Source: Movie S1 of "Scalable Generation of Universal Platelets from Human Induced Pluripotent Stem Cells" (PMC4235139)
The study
The authors differentiate human induced pluripotent stem cells (iPSCs) into megakaryocytes and then platelets in culture without serum or feeder cells, and compare these platelets with human blood platelets in laboratory tests and in mice.

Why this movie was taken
It is part of the in vitro functional tests of the iPSC platelets. Platelets were pipetted into a chamber with a glass coverslip floor and left to settle onto the glass by gravity; contact with the glass is the activating stimulus (label: "Glass Activated"). The iPSC line is not stated for this movie. Single panel, live differential interference contrast (DIC) microscopy in grey levels; no fluorescent marker. The printed clock runs from 00:00 to 51:40, read here as min:s, about 20 s per frame over 156 frames; the paper instead states 5 s intervals for 5 or 10 min, so the timing is uncertain. Scale bar 5 µm.

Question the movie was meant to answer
Do iPSC platelets respond to contact with glass, and if so, how do their shape, edges and relation to neighbouring platelets change over time?

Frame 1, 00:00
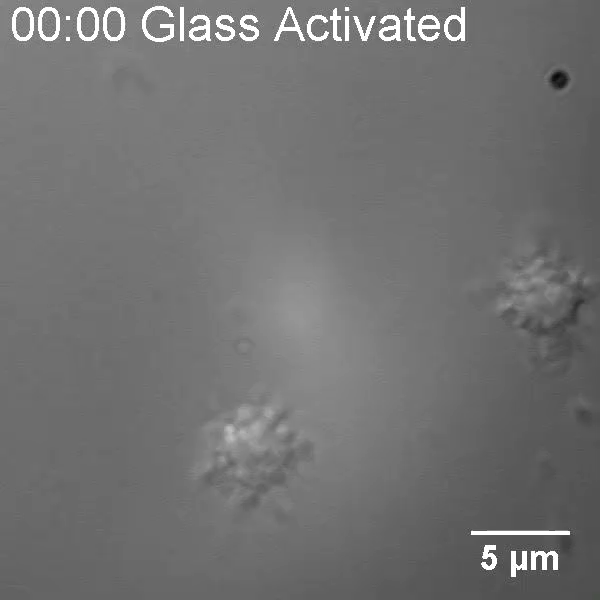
Platelets are anucleate fragments shed by megakaryocytes, here grown from human iPSCs. In blood platelets, a marginal microtubule coil and a spectrin-actin skeleton under the membrane hold the resting disc, granules store adhesive proteins and agonists such as ADP, and a folded open canalicular system provides spare membrane. When integrins and other receptors bind a surface, or proteins adsorbed on it, calcium rises, the old actin network is severed, and new actin assembly pushes out filopodia and then flat lamellipodia. Released ADP and thromboxane, with activated αIIbβ3, can recruit neighbours. The experiment asks whether iPSC platelets can run this programme when glass is the only deliberate stimulus.

Two platelet-sized bodies, each about 5 µm across, lie well apart, roughly 17 µm centre to centre, so they start without visible contact. Neither looks like a smooth resting disc: both are knobbly, with ragged margins and short projections, and the one nearer the field edge has a fainter extension on one side. They have probably begun to activate, either on touching the glass or earlier during handling, although a small clump of fragments could look similar. I see no broad, thin lamella around either, so spreading has apparently not begun. DIC shows relief, not calcium, granule release or integrin state.

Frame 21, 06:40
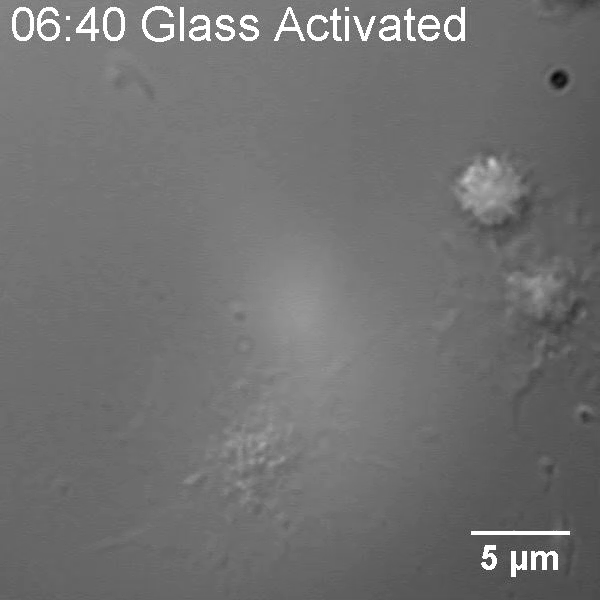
Both original platelets have gone from knobbly bodies to spreading on the glass, the shape response expected of contact activation. The one farther from the field edge put out finger-like projections by 00:40, a longer arm by 03:20 and, by 04:20, a second process toward its neighbour. Its body then lost relief, leaving a low granular centre, while faint ridges now lie 6-8 µm out. These are probably ruffles or margins of a very thin lamella, built by branched actin assembly and supplied with membrane from the open canalicular system; the granular centre may hold gathered granules and organelles. The edge platelet is not late to respond: it had radial filopodia by 00:40 and carries faint ridges of its own, but its raised centre is slower to flatten.

A third platelet came in out of focus around 01:00-01:20 and probably passed over the edge platelet at 01:40-02:00. It was not held there, moved about 5 µm away, then kept its place from 03:20, presumably adhering to the glass. It is still round and spiky, without a visible lamella. Its roughness as soon as it came into focus favours some activation before landing. Recruitment by its neighbour is possible, but its brief overlap and departure favour simple settling.

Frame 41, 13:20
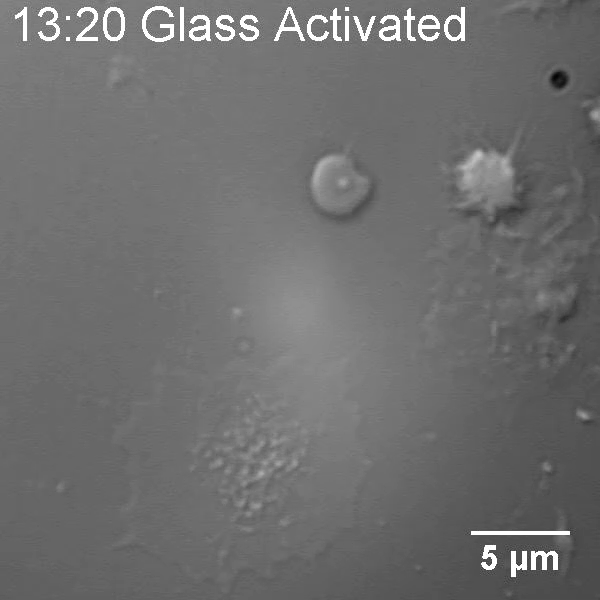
The first platelet to spread has moved from ruffling to a settled, spread state. Its moving ridges, still obvious at 07:40-09:00, have given way to a scalloped, nearly continuous margin about 12 µm across around the granular centre. This supports the earlier lamella reading: actin-driven protrusion has probably slowed as adhesions hold the edge. The edge platelet is following, its raised centre flattening while folded membrane spreads toward and up to the third platelet. The boundary between them is unclear, so contact is likely but aggregation is not shown.

The third platelet stays raised and spiky, growing fine filopodia about 2 µm long from 09:00 without an evident lamella of its own.

A fourth settled between 07:40 and 09:00 as a smooth, roughly 3 µm body, closer to a resting disc. It holds its place, but its notch and outline keep shifting, perhaps from rocking on a loose attachment or early cortical remodelling. A faint filament at 13:20 may be its first filopodium. Landing time alone therefore does not set the response; starting state probably matters too.

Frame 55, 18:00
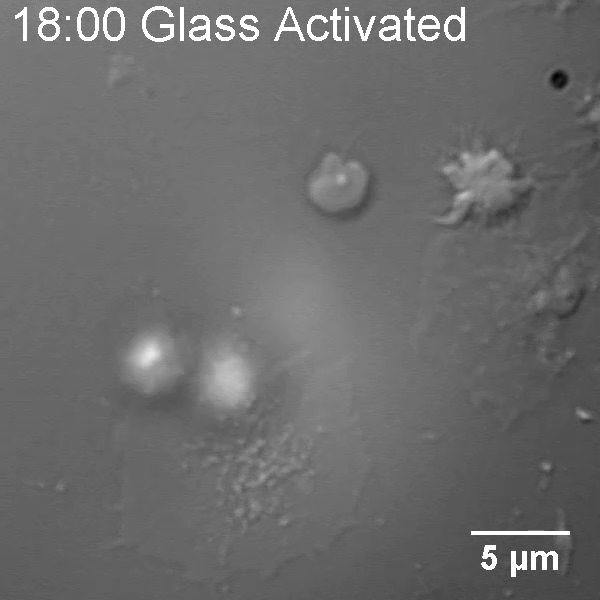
The third platelet is widening and reaching sideways: its irregular body has grown from about 3 to 4.5 µm, fringed with filopodia, and a thick fold now stands on the side facing the edge platelet. Actin assembly and retraction probably alternate here until adhesions hold a protrusion, though no flat lamella is clear. A fold roughly 3 µm long that rose there at 15:40 and sank by 16:20 may not have been its own arm, because it lay along the line where the edge platelet's thin margin shows by 17:40; it may have been that margin ruffling.

The edge platelet keeps flattening: its folds lose relief as that margin emerges beyond them, as the first platelet's did. The first platelet holds its outline, supporting a settled state.

The fourth platelet still has not spread, but it now has a thin, straight filament at least 2.5 µm long, clear from 13:40 and fixed in direction. The body drew into a teardrop toward it at 14:00, and its notch and lobes reshape around the root, so a single filopodial anchor with a restless cortex is likely.

One blurred body crossed the first platelet at 14:40 without being held. Two more travelled in together, moving nearly 5 µm between 17:40 and 18:00 while staying about 4 µm apart, which suggests a linked pair; neither adhesion nor recruitment is shown.

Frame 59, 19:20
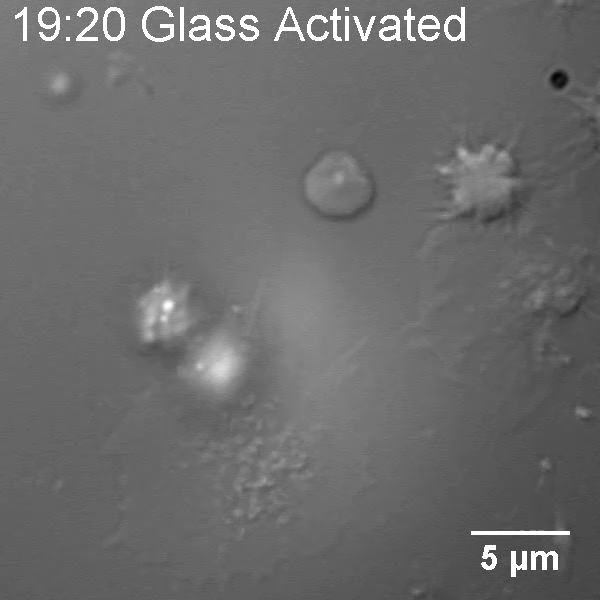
The third platelet has lost its broad protrusion: the thick fold is gone, leaving a more compact body fringed with radial filopodia. Retraction is probably winning because protrusions are not yet held by firm adhesions, though part of the fold may have been the neighbouring margin. The edge platelet, by contrast, continues to flatten, its centre becoming low and granular as the first platelet's did. A blurred body lay over it at 18:20 but had left by 18:40, another passage without capture.

Of the two newcomers, one has sunk almost into focus as a knobbly body with short spikes, so like the third it was probably partly activated before firm attachment. It has shifted about 2.5 µm, so it is not yet anchored. Its partner remains blurred about 4 µm away. The pair has turned by about 30° while keeping that spacing, so a physical link between them is more likely than fluid motion alone; no link is seen directly.

The fourth platelet briefly elongated, then closed its notch into a smooth, rounded outline, without stable spreading; its filament is fainter but keeps its direction. Thin ridges change along the first platelet's side facing the edge platelet, so its margin probably still ruffles and was not fully settled.

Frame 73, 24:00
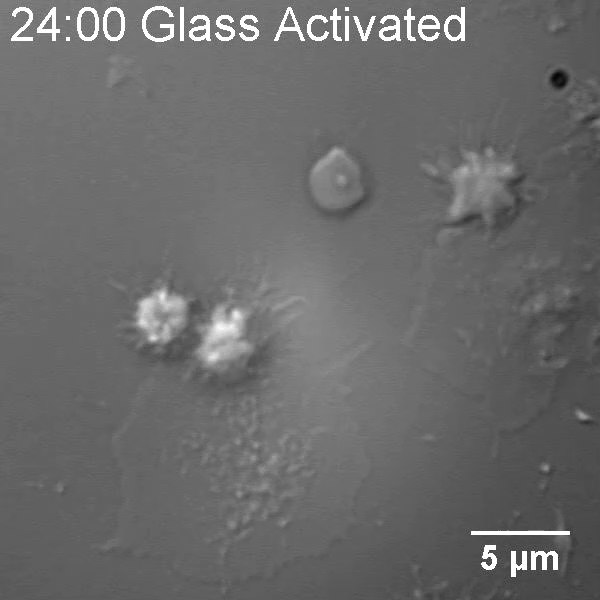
Both newcomers have gone from settling to anchored activation. The first held almost the same spot and grew radial filopodia about 2 µm long, and its knobbly body now has a central hollow. Its partner sank into focus by about 21:00-21:40, already ragged, and also carries spikes. Neither has a lamella, so actin is probably still in bundled filopodia rather than branched sheets.

The partner swung about 1 µm as it landed, but since 20:00 the pair has stayed about 3.5-4 µm apart, as it did while drifting in. That fits a link formed before landing, though each may now be attached separately. The partner overlies the first platelet's margin, so platelet-on-platelet contact is possible; aggregation is not shown.

The first platelet's broad scalloped edge persists around its granular centre. The edge platelet is flatter still, and from 21:20 its thin margin has stood as a nearly continuous line, running almost 6 µm from the third platelet's base to a corner before turning beneath the remnant centre; a raised fold along it at 21:20-22:00 sank again. The third is now star-shaped with stouter arms but still not spread. The fourth keeps remodelling, through lobed and angular outlines to a body pointed toward its single thin filament, which has kept its direction since 13:40. It is therefore probably anchored at one point, yet contact has not triggered spreading.

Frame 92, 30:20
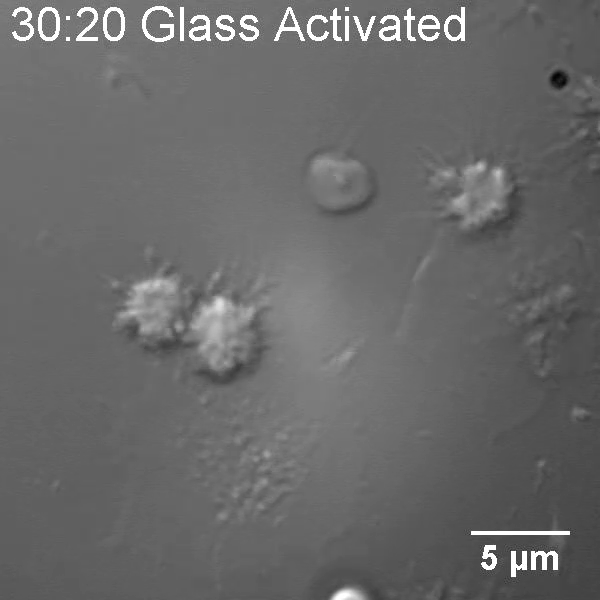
The paired newcomers are enlarging where they sit, so their activation has gone beyond filopodia, though not yet to a lamella. Each knobbly body is roughly 0.5-1 µm wider, the first one's central hollow has filled in, and both still carry spikes. Their edges now nearly touch because the bodies widened; their centres remain about 3.5-4 µm apart. Even if they arrived linked, they now behave as two separately anchored platelets and show no contraction together.

The third platelet again drew its stout arms into a compact, finely spiked body, so retraction still prevails. The fourth keeps cycling through notched and angular outlines at about 3 µm while the same thin filament runs from it. This looks like active cortical remodelling or rocking on a narrow attachment, without adhesion broad enough for spreading.

The first platelet's scalloped margin could still be followed round most of its free sides until about 29:00, but is barely detectable by 30:20. Its granular centre is slightly flatter and smaller, so thinning, retraction or slight defocus could explain the change. The edge platelet's margin keeps its place beside the third platelet's base, with a fold rising on it at 30:20, and another ridge flares at the first platelet's facing side, so ruffling continues. A smooth refractile newcomer has also arrived at the field edge.

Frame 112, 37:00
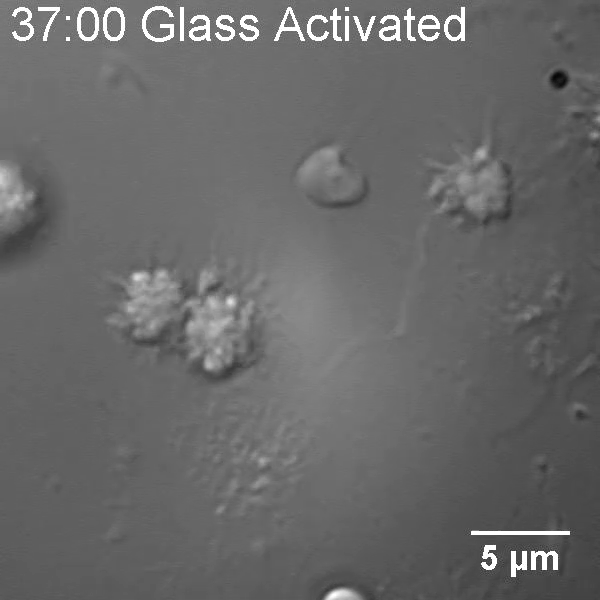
The activated platelets keep rearranging their actin where they sit rather than joining together. The paired platelets' surfaces have broken into coarser knobs with a short fringe, probably folded membrane over cortical actin. Their centres remain about 3.7 µm apart, with neither clear lamellae nor contraction toward each other.

The third platelet is about as wide as before, but its body has lost relief since about 34:40, while it keeps radial filopodia, one roughly 2 µm long. It is probably starting to flatten, so my view that retraction prevails may no longer hold, though it has reversed before.

The edge platelet's remnant centre has thinned into separate low clumps, yet its margin still stands where it was at 24:00, so the adhesions there are probably durable. A ridge at the first platelet's facing side lengthened until it met that margin's corner at about 32:00, suggesting that the two spread platelets touch or nearly touch. Most of the first platelet's outer margin has not reappeared although its granules remain distinct, which makes thinning or retraction of its lamella likelier than defocus.

The fourth still cycles through notched and angular outlines without spreading; its filament is hard to follow after about 33:00. A blurred body crossed near the fourth at 35:00 and over the edge platelet at 35:20-36:00, then was gone by 37:00, so it was not captured; another knobbly body has entered at the opposite side.

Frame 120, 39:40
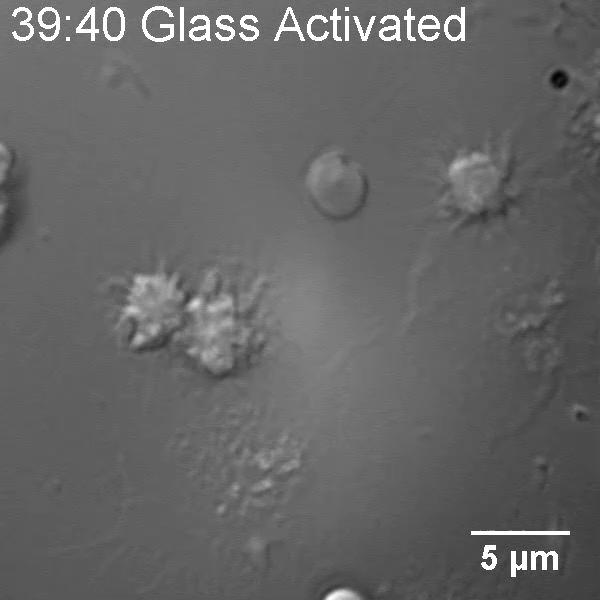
The third platelet has reversed again: it has pulled its irregular, flattening body back into a compact raised core about 3 µm wide, with filopodia about 1-2 µm long now radiating around most of it. My suggestion at 37:00 that it was starting to flatten therefore looks premature. Actomyosin contraction is probably gathering its contents centrally, while actin bundles keep the spikes extended; this could still precede spreading, but no lamella is visible.

The pair stays about 3.6 µm apart. The one overlying the first platelet has a narrower raised core and looser folds on the side away from its mate, perhaps an early shift of membrane outward. Its mate stays spiky, with a deep cleft in one side.

The fourth passed from notched through teardrop to a smooth near-circle with a small pit. It has rounded up before, so this is probably another cycle.

The knobbly newcomer lies mostly out of view by 39:00, with only smooth rims left at the field edge, so its attachment cannot be judged. Line-like ridges persist between the first and edge platelets, whose low granular remnants remain; the edge platelet's margin is still in its place.

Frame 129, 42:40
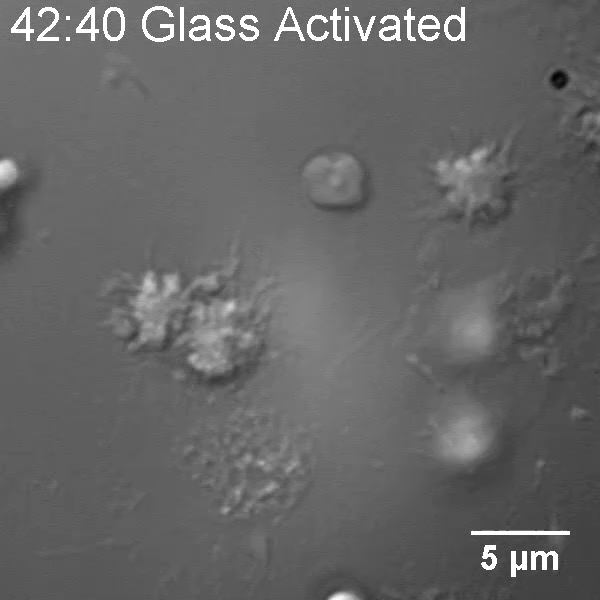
The edge platelet's margin has started ruffling again after standing almost still for about 20 clock minutes. The line facing the first platelet stayed nearly continuous until 41:40, then rose and broke into short folds at 42:20-42:40. Two blurred platelet-sized bodies bracket this. One crossed the corner of the margin at 41:00 and has stayed within about 1.5 µm of its resting place beyond the edge platelet since 41:20, without an immediate flare. The other appeared beside the third platelet at 42:00 and moved across the line by 42:20, just as the folds rose. Local contact or released agonist could therefore have restarted actin protrusion, but spontaneous ruffling fits too. Neither newcomer is clearly in focus, so capture is not shown.

The first platelet's granular centre has gained relief and by 42:40 is bounded on one side by a smooth rim, about 7 µm across, well inside its old 12 µm outline. Its contents are probably drawing together as the broad lamella thins or withdraws.

The pair keeps its spacing while looser folds fill out around and between the cores, and the one over the first platelet extends an irregular process. The third platelet stayed compact through 41:20, then opened into a lower, knobbly star, continuing its reversible cycle. The fourth went from rounded through angular to notched, still about 3 µm wide and unspread.

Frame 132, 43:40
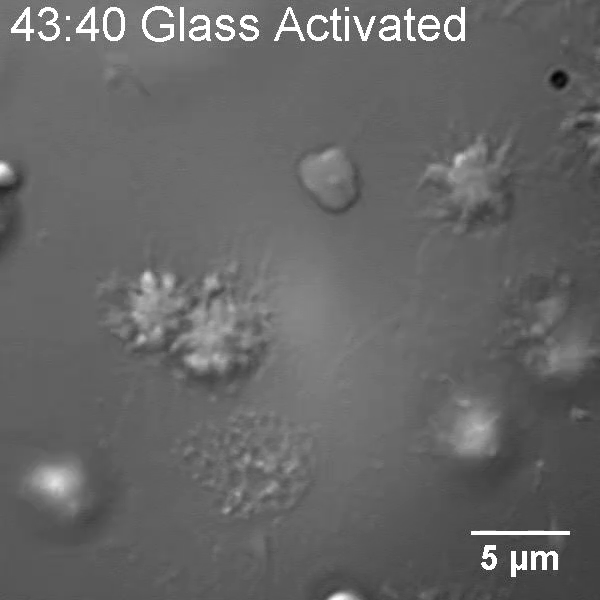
The two newcomers near the edge platelet now part ways, suggesting that adhesion, rather than arrival, decides which platelets stay. The one nearer the granular remnant crept over it, then slid about 3 µm in the last 20 s to its far side, still blurred. Passing over a spread platelet was therefore not enough to anchor it firmly. The other moved less than 1 µm and is coming into focus with a ragged surface and a thin projection, so it is probably attaching, already partly activated. A third blurred body drifted in near the first platelet, unattached.

The edge platelet's raised folds, still present at 43:20, have subsided into faint smooth lines, one reaching toward the third platelet. They rose as the crossing newcomer passed over the margin and settled as it moved away, which fits a brief local trigger, but two matching moments cannot rule out coincidence. The first platelet keeps its rimmed granular centre, with no broad margin visible around it.

The third platelet regained a small side arm, the paired platelet's upward process shortened into a knob, and the fourth went from notched to angular. None formed a clear lamella.

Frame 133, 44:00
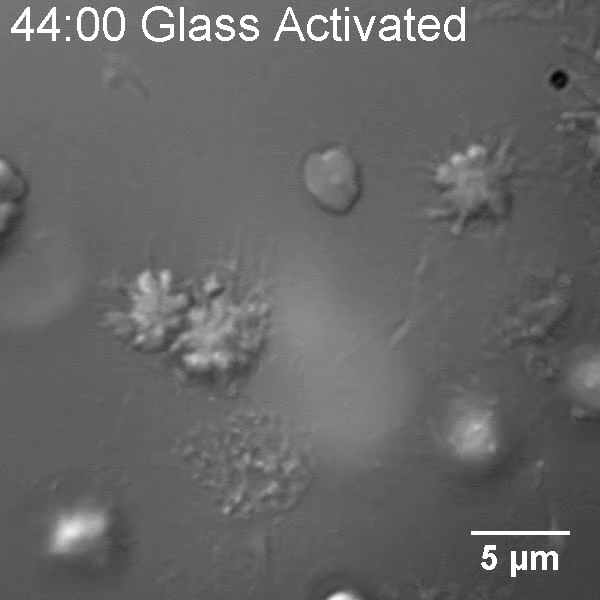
The edge platelet's margin is ruffling again: two short raised folds have appeared along the faint line running toward the third platelet. No newcomer in focus lies on that line now, so actin protrusion there probably comes in spontaneous bursts, with thin membrane lifting and settling again; a large, strongly blurred body drifting above the region makes a neighbour's influence hard to exclude.

The newcomers continue to sort themselves. The one that crossed the edge platelet slid about 2 µm farther away, exposing the low remnant beneath, so it made no lasting hold. The body near the first platelet drifted almost 3 µm and remains blurred. The ragged newcomer, by contrast, hardly moved and its granular surface is sharpening, which fits attachment, though it is not yet fully in focus.

The third platelet withdrew its side arm into a knobby core while its radial spikes persist, another turn of its protrusion-retraction cycle. The pair keeps its spacing and folds, and the fourth stays smooth and unspread.

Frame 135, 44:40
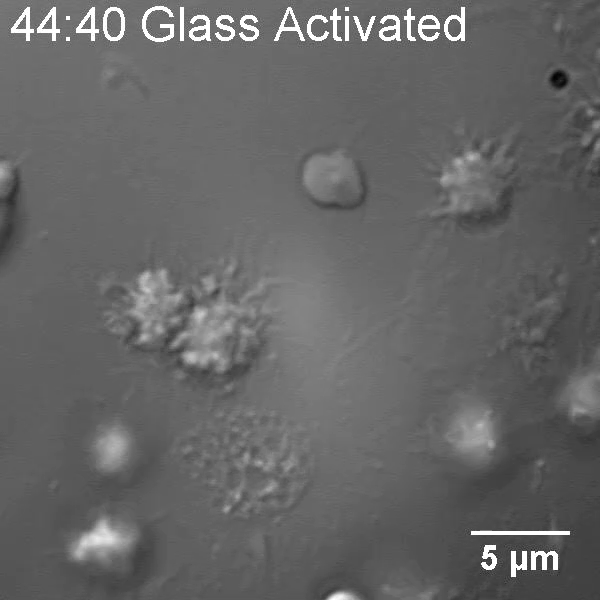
The edge platelet's latest ruffle lasted only briefly: its two raised folds had sunk into faint lines by 44:20 and were barely visible at 44:40. This fits short bursts of actin protrusion, with membrane that lifts without making adhesions and then settles.

The newcomers are slowing. The body near the first platelet moved about 1 µm, then nearly stopped while its angular outline sharpened, probably making first contacts. The one that crossed the edge platelet shifted only about 1 µm in 40 s, far less than before, so it may be finding a hold beyond it; weaker fluid drift is less likely, because a new blurred body moved over 3 µm in the last 20 s. The ragged newcomer stays put without clear spreading.

The third platelet withdrew its lower arms into a compact core but keeps its upper filopodia. The pair holds its spacing, with one thin process reaching out from the platelet over the first. The fourth broadened from tapered to blunt, still unspread.

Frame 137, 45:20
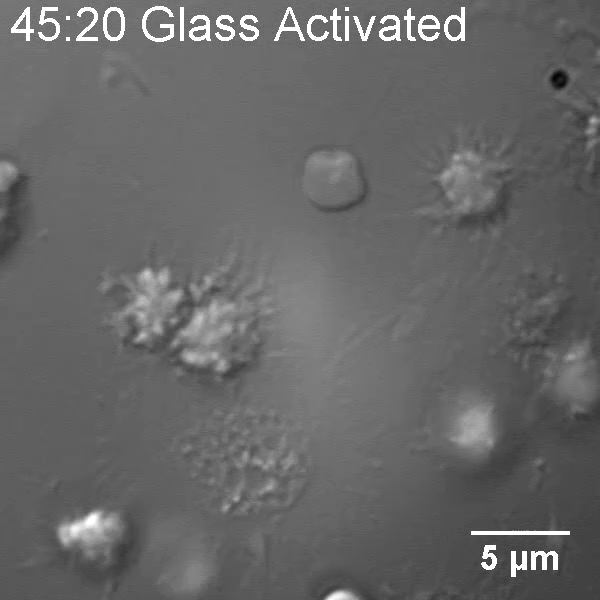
The edge platelet's margin fired another short burst of actin-driven ruffling. A raised fold stood up along its line toward the third platelet at 45:00 and had sunk to a faint, smoother trace by 45:20, so membrane there is still lifting and settling along a margin that keeps its place.

Passing near a spread platelet again failed to guarantee capture. The new blurred body drifted about 2 µm to the first platelet's granular margin, then was gone from there; a fainter body about 6 µm farther on is probably the same one. The angular newcomer shifted about 0.9 µm as its knobs sharpened, supporting loose attachment that is still tightening.

The body beyond the edge platelet moved back about 1.5 µm toward the remnant, so my suggestion that it had found a hold there was premature. A flexible tether or fluid motion could explain the return. The ragged newcomer stayed put.

The third platelet is compact with fine radial filopodia. The pair keeps its spacing, but the thin process has been withdrawn. The fourth became squarer, still unspread.

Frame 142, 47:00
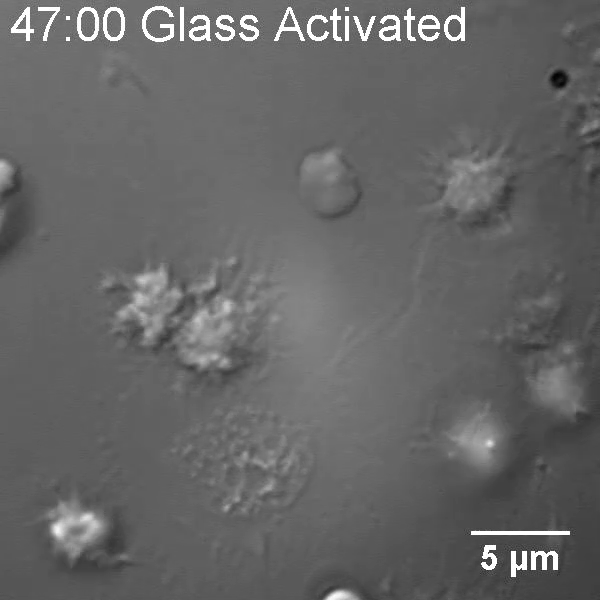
The angular newcomer near the first platelet has gone from settling to anchored activation, following the paired platelets' route. It moved under 1 µm, developed a central hollow from 46:00, then put out short radial filopodia and a process about 2 µm long by 47:00. Adhesion signalling has probably switched on bundled actin growth; the hollow may be an infolded surface or simply relief.

The ragged newcomer also carries thin spikes and barely moves, supporting attachment. The body beyond the edge platelet crept about 1 µm farther toward the remnant, its outline roughening, but it remains blurred. The faint drifting body vanished by 45:40, so it was not captured.

The edge platelet's broken ridges have rejoined into a thin line reaching the third platelet's base, close to the course its margin has held since about 21:20. A lamellar margin that ruffles and then settles back is therefore much likelier than a new tether between the two platelets. The third platelet, compact and spiky through 46:40, now shows a low fold at its base, which may again be reversible. The pair keeps its spacing, and the fourth became oval with a small bud, still unspread.

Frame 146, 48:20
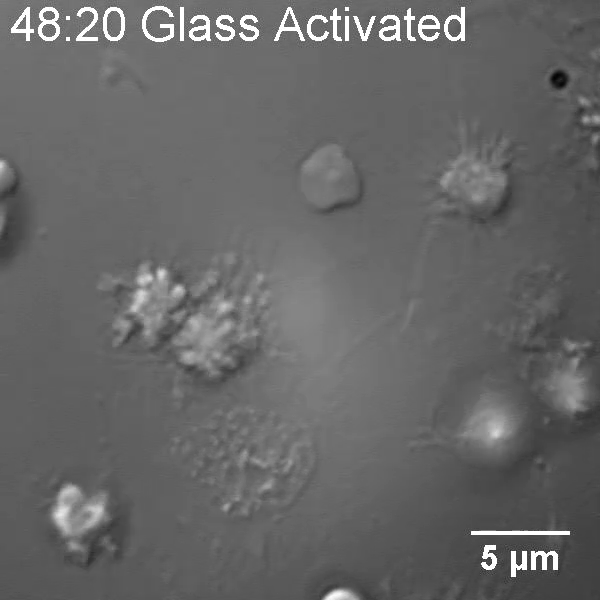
The angular newcomer has already reversed its first protrusions. Its 2 µm process shortened by 47:20 and its radial spikes thinned out, and by 48:20 its body had drawn into two lobes around a deep cleft. Cortical contraction is probably winning, as in the third platelet, which lost its basal fold by 47:40 and now keeps its longest filopodia, nearly 2 µm, on one side.

The edge platelet's curved line still reaches the third, and a short fold rose at its bend at 47:20, subsided, then rose there again by 48:20. Repeated local ruffling supports a lamellar margin over a tether.

The ragged newcomer's thin processes hold their place while its blurred body shifts slightly, suggesting filopodial anchorage without flattening. The body beyond the edge platelet stays within about 1 µm and shows ragged ridges, making attachment likelier.

The pair keeps its spacing; the member over the first platelet has fuller folds on its free side. The fourth remains unspread.

